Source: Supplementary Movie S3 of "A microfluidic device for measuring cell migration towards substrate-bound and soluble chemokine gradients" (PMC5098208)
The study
The authors build a microfluidic chamber in which cells can be exposed to a chemokine gradient fixed to the surface and a soluble one formed by diffusion without flow, and track single mouse dendritic cells in it.

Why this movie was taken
It combines both kinds of gradient. Bone-marrow-derived dendritic cells from C57BL/6J mice, matured with LPS, sit in a fibronectin-coated chamber (200 µm wide), seen in grey transmitted light. Red is Cy3-streptavidin, marking two printed gradients of immobilised CCL21, in the middle and lower areas; redder means more CCL21. Green is FITC-dextran (10 kDa), supplied with soluble CCL19 as a stand-in for its concentration; CCL19 enters from the top and opposes the printed gradients. Black boxes mark the tracked areas, labelled CCL19 high (no printed gradient), medium and low. The printed clock runs from 0 to 9030 s, about 30 s per frame. Scale bar 50 µm.

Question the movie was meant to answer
How do dendritic cells move when a fixed and a soluble chemokine gradient are present together, and does this differ between areas or over time?

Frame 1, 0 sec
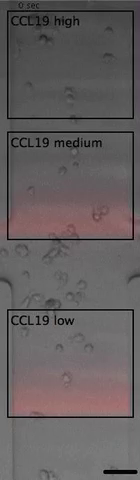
These are LPS-matured dendritic cells, which carry the receptor CCR7 and normally use it to travel from tissue through lymphatic vessels into lymph nodes. CCR7 reads two ligands. CCL21 has a charged tail that lets it bind to surfaces, so cells can follow it by haptotaxis, whereas CCL19 diffuses freely and draws cells by chemotaxis. In other work, CCL19 also desensitises and internalises CCR7 more strongly than CCL21, so soluble ligand could both attract the cells and blunt their response to the bound cue. The chamber sets these signals against each other, with two immobilised CCL21 gradients climbing away from the CCL19 inlet, so each cell must choose a direction using one shared receptor.

At the start only the fixed cue is evident. The Cy3 signal deepens gradually across the medium and low areas to a sharp end, and the high area has none. No FITC-dextran signal is apparent, so soluble CCL19 has probably not yet reached the cells in quantity. The cells are mostly compact and rounded, some with irregular outlines, scattered through all three areas and most crowded between the two printed regions. That crowding may reflect loading or earlier migration up CCL21; a single frame cannot tell which, nor show any direction of movement.

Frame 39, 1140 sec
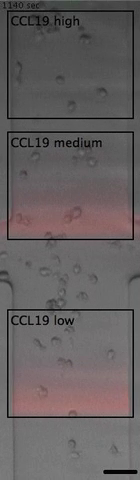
The dendritic cells are crawling, but they share no lasting direction yet. In the high area, one cell travels about 55-60 µm away from the CCL19 inlet (about 3 µm/min), and from about 900 s another follows along the side wall. Others drift that way and return, climb toward the inlet and fall back, or hover. Steady fluid drift would carry them together, so most of this is probably undirected motility.

In the medium area, CCR7 could already read bound CCL21, yet few cells gain ground toward it. A few work up the Cy3 ramp at first, but between about 930 and 1140 s two turn and run roughly 40-60 µm toward the inlet, while neighbours hold on the ramp. FITC-dextran is at most a trace at the inlet itself, so CCL19 is an unlikely guide; loose attachment or a brief fluid disturbance may contribute.

In the low area movement is also mixed, with only some cells reaching the CCL21-rich end. Between the printed regions, cells elongate, round up and swap neighbours, and from about 900 s several edge toward the inlet, but the crowd remains.

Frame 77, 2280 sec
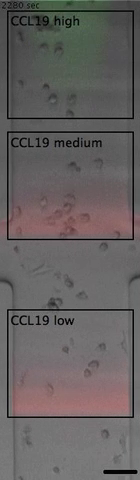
Soluble CCL19 is now arriving: FITC-dextran appears at the inlet end of the high area from about 1500 s and extends through much of it by 2280 s. As it does, the dendritic cells there largely stop travelling away from the inlet. A wall cell that had been moving away halts near the lower edge at about 1750 s, several hover there, and one crawls about 60 µm toward the source, mostly after 1530 s (4-5 µm/min). CCR7 chemotaxis would explain this. That cell turned back before the dextran visibly reached it, so CCL19 below the visible limit may have acted first. Neighbours moving differently also argues against fluid drift as the main driver.

In the medium area, haptotaxis is now evident. A few cells crawl 60-80 µm from the upper ramp toward dense CCL21 (about 5 µm/min), others come back from just beyond its edge, and more cells occupy the Cy3-rich end while the crowd between the printed regions thins. One cell instead edges down the ramp toward the inlet.

Low-area cells also advance up their CCL21 ramp, by about 2 µm/min on average, and four or five gather on its weaker half near 1800 s. They do not settle in the rich end; at least one crosses it and leaves.

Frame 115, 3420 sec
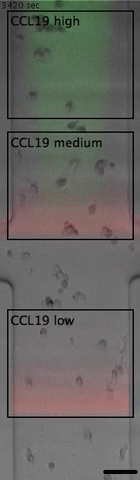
Soluble CCL19 now competes with bound CCL21 inside the medium area, and many dendritic cells change direction. Between about 2400 and 2850 s, several leave the richer half of the CCL21 ramp and crawl about 50 µm down it toward the inlet (6-7 µm/min), so the hold of CCL21 was temporary. Chemotaxis through CCR7 probably overrides haptotaxis here. The reversal begins before FITC-dextran clearly enters this area, so either CCL19 below the visible limit suffices or the cells' response to CCL21 has weakened.

Most of these cells then linger on the upper ramp, and a small clump stays at the rich end even as dextran reaches the ramp. Opposing cues may balance there; CCR7 desensitisation or cell-cell contact could also slow them.

In the high area, one cell climbs roughly 70 µm toward the source in about 10 min, while neighbours move less, so responsiveness varies between cells.

Low-area cells, without visible dextran, show no shared reversal. About five gather by the side wall on the CCL21 ramp near 2900-3100 s and then separate, one leaves past the rich end, and another returns about 50 µm from it. This fits CCL19 as the trigger upstream.

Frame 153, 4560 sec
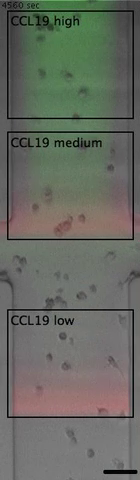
CCL19 now overlaps nearly the whole CCL21 ramp in the medium area, since FITC-dextran extends into its rich end and, faintly, beyond. Still, the dendritic cells do not all follow it. Cells on the upper ramp, farthest from the densest CCL21, drift slowly toward the inlet and then disperse, with some apparently crossing into the high area. A clump at the rich end stays for the full 19 min, shuffling slightly as single cells come and go beside it. CCL19 therefore does not override CCL21 in every cell; strong bound CCL21, adhesion between cells or desensitised CCR7 could hold these back.

In the high area, what appears to be one cell climbs over 100 µm between 3810 and 4380 s (about 12 µm/min), while others hover or slip back. Two touching cells stay nearly in place until about 4380 s, so contact probably slows directed crawling.

In the low area, where dextran is at most a trace by the end, movement favours bound CCL21. Three or four cells crawl roughly 40-60 µm up the ramp into its rich end by about 3900 s, then cross its edge and leave instead of staying. Haptotaxis probably still biases cells where CCL19 is scarce, but dense CCL21 does not retain them.

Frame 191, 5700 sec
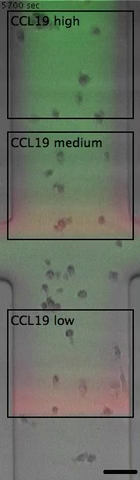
CCL19 chemotaxis becomes sustained in the high area. Several dendritic cells climb toward the inlet through much of the interval, among them a wall cell covering about 115 µm between 4860 and 5700 s (8 µm/min) and a mid-channel cell covering about 110 µm in 18 min (6 µm/min). In the medium area, three cells also crawl 50-70 µm down the CCL21 ramp (3-5 µm/min), one of them from the rich end, so CCL19 gains on bound CCL21. A smaller clump and one separate cell remain in dense CCL21, so cell-cell contact alone cannot explain retention.

Around 5280 and 5520 s, cells in several areas hop toward the inlet, some by about 30 µm, and largely fall back within 30 s. Crawling does not reverse this fast, so fluid jolts probably moved loosely attached cells.

FITC-dextran now spreads through the gap and, faintly, onto the lower CCL21 ramp, but the low-area cells do not turn. Two creep about 30 µm up the ramp, a wall cell apparently travels about 75 µm toward dense CCL21, and one passes through the rich end and leaves, while one returns from beyond it. CCL19 may still be too dilute or its gradient too shallow here. This weakens the earlier idea that CCL19 below visibility is enough to turn cells, unless they differ in sensitivity.

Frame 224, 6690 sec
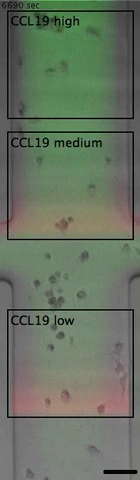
Soluble CCL19 keeps guiding chemotaxis upstream. From near the lower edge of the high area, several dendritic cells climb toward the inlet through most of the interval. One appears to cover about 120 µm in 16 min (7-8 µm/min), with others following. This persistence argues against desensitisation shutting CCR7 down in these cells; in other work, internalised CCR7 recycles to the surface (PMC6321256), which may keep them responsive.

In the medium area, dense CCL21 no longer holds every cell. One near the side wall leaves the rich end after about 6030 s and apparently climbs over 100 µm into the high area by 6690 s (about 11 µm/min). Another moves up the ramp, then stalls. The small clump stays, so adhesion or differing sensitivity probably adds to CCL21's hold.

FITC-dextran now overlaps the low CCL21 band, and the earlier bias of low-area cells toward dense CCL21 is no longer apparent, although they do not reverse together. One climbs about 50 µm toward the inlet (3 µm/min), another slips back into dense CCL21, and others linger there. CCL19 may be offsetting the bound cue. Between the printed regions, the crowd reshuffles without a shared direction.

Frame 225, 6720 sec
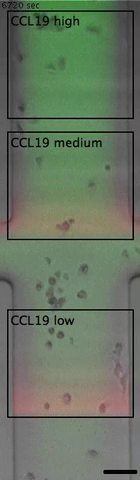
Chemotaxis toward CCL19 continues over these 30 s, but this is too short to show a change in the overall balance. In the high area, a few dendritic cells edge about 5 µm toward the inlet, roughly the pace of the earlier climbers, which fits CCR7 still signalling there. In the medium area, one rounded cell near the side wall instead slips back about 10 µm, while the small clump stays in dense CCL21. The cells on the low CCL21 band shift only slightly and in different directions.

Between the printed regions, one cell at the edge of the crowd moves about 20 µm away from the inlet. That is faster than dendritic cells usually crawl in other work, so it is probably loosely attached and was carried by brief fluid movement, rather than steered by CCL21. A few other cells shift the same way by less, while the touching cells beside them hardly move, perhaps because they adhere better. Such single steps should not be read as chemokine-guided turns.

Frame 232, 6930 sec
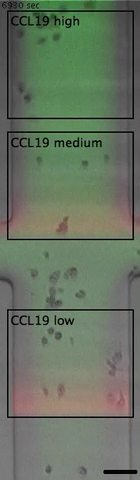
Chemotaxis toward CCL19 is now nearly uniform in the high area: most of the dendritic cells I can follow, including those along the side wall, climb steadily about 30-45 µm in 3.5 min (9-12 µm/min), and one leaves the area toward the inlet. Matching motion in separate cells with no printed CCL21 beneath them suggests their CCR7 reads the same soluble gradient.

Medium cells remain divided. One on the CCL21 ramp shifts about 30 µm toward the inlet, but roughly 20 µm of that comes in the final 30 s, when its neighbour and a cell in the gap also jump. Brief fluid movement probably contributed. Another ramp cell stays put, and the clump in dense CCL21 only rearranges.

On the low CCL21 band, three cells edge about 15-25 µm toward the inlet, while an elongated cell follows the wall into dense CCL21. This could be an early response to CCL19, but cells beyond the band move both ways and the gap crowd only reshuffles.

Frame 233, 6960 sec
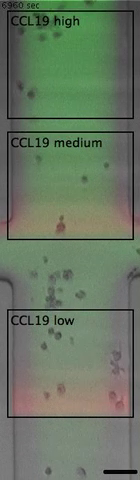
Chemotaxis toward CCL19 continues in the high area, where each dendritic cell I can follow advances another 3-7 µm in 30 s toward the inlet, close to the earlier pace. One of the pair near the side wall also angles toward the middle of the channel.

The medium area clarifies the previous jump. The CCL21-ramp cell that had sprung toward the inlet now falls back about 25 µm, its neighbour drops about 10 µm, and a gap cell shifts the same way by less. So fast a reversal is probably fluid movement rocking loosely attached cells rather than CCR7 choosing CCL21 over CCL19. Most of that ramp cell's earlier gain should therefore not be counted as chemotaxis.

Nearby adherent cells, including the clump in dense CCL21, only rearrange. In the low area, one band cell and one above it slip back 6-7 µm, weakening the case for an early CCL19 response, while the elongated wall cell rounds up within dense CCL21, perhaps pausing between protrusions.

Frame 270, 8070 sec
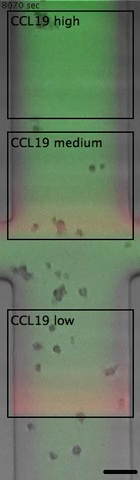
CCL19 chemotaxis has carried the last followable dendritic cells through the high area. The two trailing near the side wall climb about 80-100 µm to its inlet end by 7500-7710 s, where cells stay clumped. They may have reached strong enough CCL19 to flatten directional sensing, or contact may hold them.

Upstream movement in the medium area is patchier. One cell apparently climbs about 40 µm to the high-medium boundary, then stalls; another first slips back about 25 µm, then creeps about 45 µm toward the inlet. The clump in dense CCL21 persists, and two gap cells join that rich end, where both cues pointed the same way.

In the gap, several cells peel off the crowd after 7500 s and regroup at the wall corner, while the rest remain clumped.

The low area stays divided. A ramp cell climbs toward the inlet by at least 35 µm, while a cell from above first moves about 35 µm up the CCL21 ramp to meet it; after they touch I cannot tell which climbs on. A wall cell slides toward dense CCL21. Other wall cells stretch out there, some apparently leave, and one returns to its far edge, so neither cue dominates.

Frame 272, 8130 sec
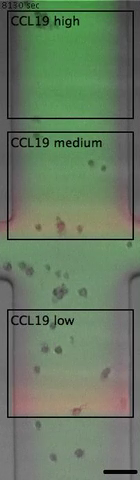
The dendritic cells keep crawling, but 60 s is too short to shift the balance between chemokines. At the far edge of the low CCL21 band, the returning cell crawls about 8 µm back into dense CCL21 and shows a thin, branched process. This is probably either a new protrusion or a retracting tail. Bound CCL21 and CCL19 point the same way there, so the move cannot separate haptotaxis from chemotaxis.

Elsewhere in the low area, one cell above the band moves about 10 µm sideways toward a neighbour, and the elongated wall cell reorients, so neither gradient dominates.

In the gap, the corner group loosens: one cell moves about 10 µm toward the side channel while the remaining pair edges toward the inlet.

Medium cells still differ. One ramp cell climbs about 7 µm in the final 30 s as its neighbour barely moves, while a cell at the high-medium boundary slips back about 10 µm. The dense-CCL21 clump and the inlet-end clump persist, consistent with stable adhesion or weak directional sensing.

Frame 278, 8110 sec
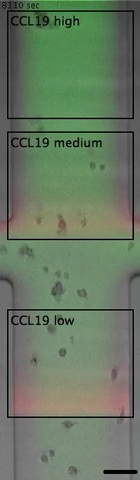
Chemotaxis toward CCL19 now seems to reach part of the gap crowd. Over these 180 s, the dendritic cell pair near the wall corner stays in contact and climbs about 25 µm toward the inlet (roughly 9 µm/min), and the cell beside the side channel follows a similar course. The larger clump nearby only reshapes, so uniform fluid drift is unlikely.

In the medium area, the two cells flanking the dense-CCL21 clump stretch and advance about 10 µm down the ramp, while the clump stays. This again suggests that CCL21's hold varies between cells.

The low area splits further. One cell climbs about 35 µm toward the inlet while its former neighbour barely moves. The cell that had re-entered dense CCL21 reverses and leaves by about 20-25 µm, so that return was brief. A wall cell elongates across the same edge, and two cells beyond travel away from the inlet. These moves oppose both cues, probably reflecting undirected motility or weak CCR7 guidance.

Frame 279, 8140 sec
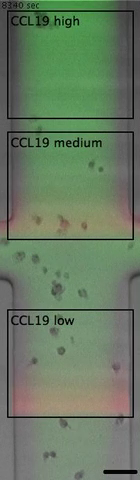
Chemotaxis of the gap's corner pair falters: between printed 8310 and 8340 s (the last note's moment was 8310 s), the two dendritic cells lose contact, round up and end about 25 µm apart, each roughly 8-10 µm farther from the inlet. The cell beside the side channel instead advances about 12 µm toward CCL19, while the single cells and clump nearby hardly move. Uniform flow would not produce this; release of a shared adhesion and tail retraction probably did. The pair's earlier climb therefore looks less like sustained guidance.

In dense CCL21, the clump reshapes but stays. One flanking cell extends a thin process on its side toward the wall, while the other shortens and falls back about 8 µm, partly undoing its advance toward CCL19.

In the low area, the wall cell above dense CCL21 rounds up and shifts about 10 µm toward the inlet, but the wall cell across the band's far edge slips farther out. Neither chemokine yet dominates there.

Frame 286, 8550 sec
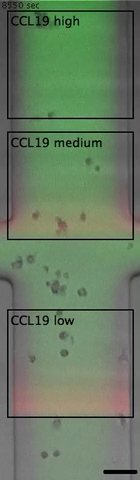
CCL19 chemotaxis continues between 8340 and 8550 s, but only in some dendritic cells. A cell at the high-medium boundary climbs about 20 µm into the high area while angling toward mid-channel. In dense CCL21, the flanking cells advance about 6 and 14 µm toward the inlet; the clump only reshapes, so retention still differs between neighbours.

Around 8460 s, low-area cells and the pair beyond the band jump about 15-30 µm away from the inlet, then return within 30 s. Large clumps hardly move, supporting the earlier reading that fluid jolts displace loosely attached cells.

The corner pair briefly draws together without resuming its climb, and the side-channel cell leaves sideways, weakening the idea that CCL19 was guiding this group.

At the low band's far edge, one cell creeps about 15 µm to dense CCL21, then retreats by nearly as much. The wall cell above spreads and shifts about 12 µm toward CCL19. CCR7 guidance there probably remains weak or short-lived.

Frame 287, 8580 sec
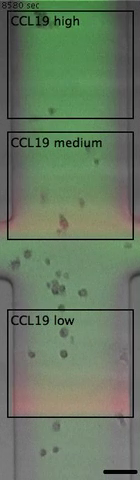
The apparent burst toward CCL19 in the medium area is probably another fluid jolt rather than chemotaxis. In 30 s, the two dendritic cells flanking the dense-CCL21 clump shift roughly 20 and 30 µm toward the inlet (40-60 µm/min), if the faint cell near the wall is the same one, and the pair higher on the ramp shifts about 10-17 µm. That far exceeds the 7-12 µm/min of the earlier sustained climbers. Two of these cells also turn faint, as if lifted out of focus, which fits weak attachment.

The clump hardly moves but tightens and tapers toward the inlet, so cell-cell and substrate adhesion probably anchor it. The flanking cells' earlier small advances are therefore weaker evidence that CCL21's hold differs between neighbours; attachment may differ instead.

The high-area cell climbs about 6 µm, compatible with continued chemotaxis. In the gap and low area, some cells edge 5-10 µm toward the inlet, while others stay put or slip the opposite way, so no shared guidance emerges there.

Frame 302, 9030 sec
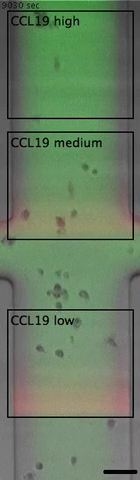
CCL19 chemotaxis still guides some dendritic cells as the recording ends. The high-area cell climbs steadily by about 70 µm (9-10 µm/min). After 8640 s the corner pair heads toward the inlet separately, by about 60 and 40 µm. Guidance in this group may therefore only have paused, although CCL21 pointed the same way until the leading cell entered its dense end.

The medium-area burst did reverse within 60 s, supporting a fluid jolt, and around 8700 s another jolt briefly shifts cells in several areas away from the inlet. One flanking cell then crosses beside the clump and climbs about 35 µm down the CCL21 ramp, mostly after 8880 s, while its partner and the clump stay. This restores evidence for unequal retention.

Low-area responses remain weaker: two cells gain about 15-25 µm toward CCL19, others little. Beyond the band, one cell ends roughly 70 µm farther from both cues, about 20 µm of it around the 8700 s jolt, so crawling continues there without effective guidance. CCL19 thus increasingly wins upstream, but position, adhesion and probably CCR7 state limit its hold.

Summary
LPS-matured dendritic cells use CCR7 to read bound CCL21 (haptotaxis) and soluble CCL19 (chemotaxis), which here compete for their direction. During the first 19 min, with no dextran beyond a trace at the inlet, they crawled without a lasting shared direction. From about 1140 to 2280 s, cells on both printed ramps moved toward dense CCL21. FITC-dextran entered the high area from about 1500 s. Between about 2400 and 2850 s, several medium cells reversed and crawled down the CCL21 ramp toward the inlet. By 4560 s dextran covered that ramp, yet a clump stayed in dense CCL21 and persisted to the end. From about 4600 s, high-area cells climbed toward CCL19 at roughly 6-12 µm/min, many gathering at the inlet end by about 7700 s. Low-area cells tended to move up their CCL21 ramp until about 5700 s, when dextran had spread onto it, and then lost that bias. Brief, reversible jumps, notably around 5280, 6930, 8460, 8580 and 8700 s, were probably fluid jolts and not guidance.

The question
The movie answers this partly. Cells first favoured bound CCL21 on both ramps (clearest at 1140-2280 s), then increasingly moved toward CCL19 as it arrived. The balance depends on place: movement toward CCL19 is clearest in the high area, where no printed cue opposes it (5700, 6930 and 9030 s). In the medium area, some cells leave dense CCL21 while others remain (4560, 5700, 6690 and 9030 s). In the low area, CCL21 leads modestly before dextran arrives (2280 and 4560 s), and neither cue clearly dominates afterwards (6690 s to the end). In the authors' movie with CCL19 alone, upstream movement is also strongest in the high area and weak in the low one, so the place effect need not come from CCL21. Few cells, jolts and uncertain identities prevent a firm ranking of the cues.

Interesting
First, medium-area cells reversed before dextran visibly reached them. They may detect CCL19 below the imaging limit, or their response to CCL21 may have faded. Dextran is also an imperfect stand-in: in collagen gels, CCL19 forms a differently shaped gradient (PMC9234131). I am moderately sure of the timing, not the cause. Labelled CCL19, and a run without CCL19, would separate these.

Second, a clump stayed in dense CCL21 for over an hour while neighbours left. Cell-cell adhesion, substrate adhesion or different CCR7 levels could hold it; in other work CCL21 induces adhesion better than CCL19 (PMC6321256). Its persistence is clear, though membership changed and the cause is unknown. CCR7 reporters, adhesion-blocking antibodies and sparser seeding would test this.

Third, low-area cells lost their drift up the CCL21 ramp (about 1-2 µm/min) as dextran spread, but did not reverse. The two cues may cancel, CCL19 may remove CCR7 from the surface, or the responsive cells may simply have left past the rich end. I am fairly sure the bias faded, less sure why. The same printed gradient without CCL19, and a CCR7 surface reporter, would tell these apart.

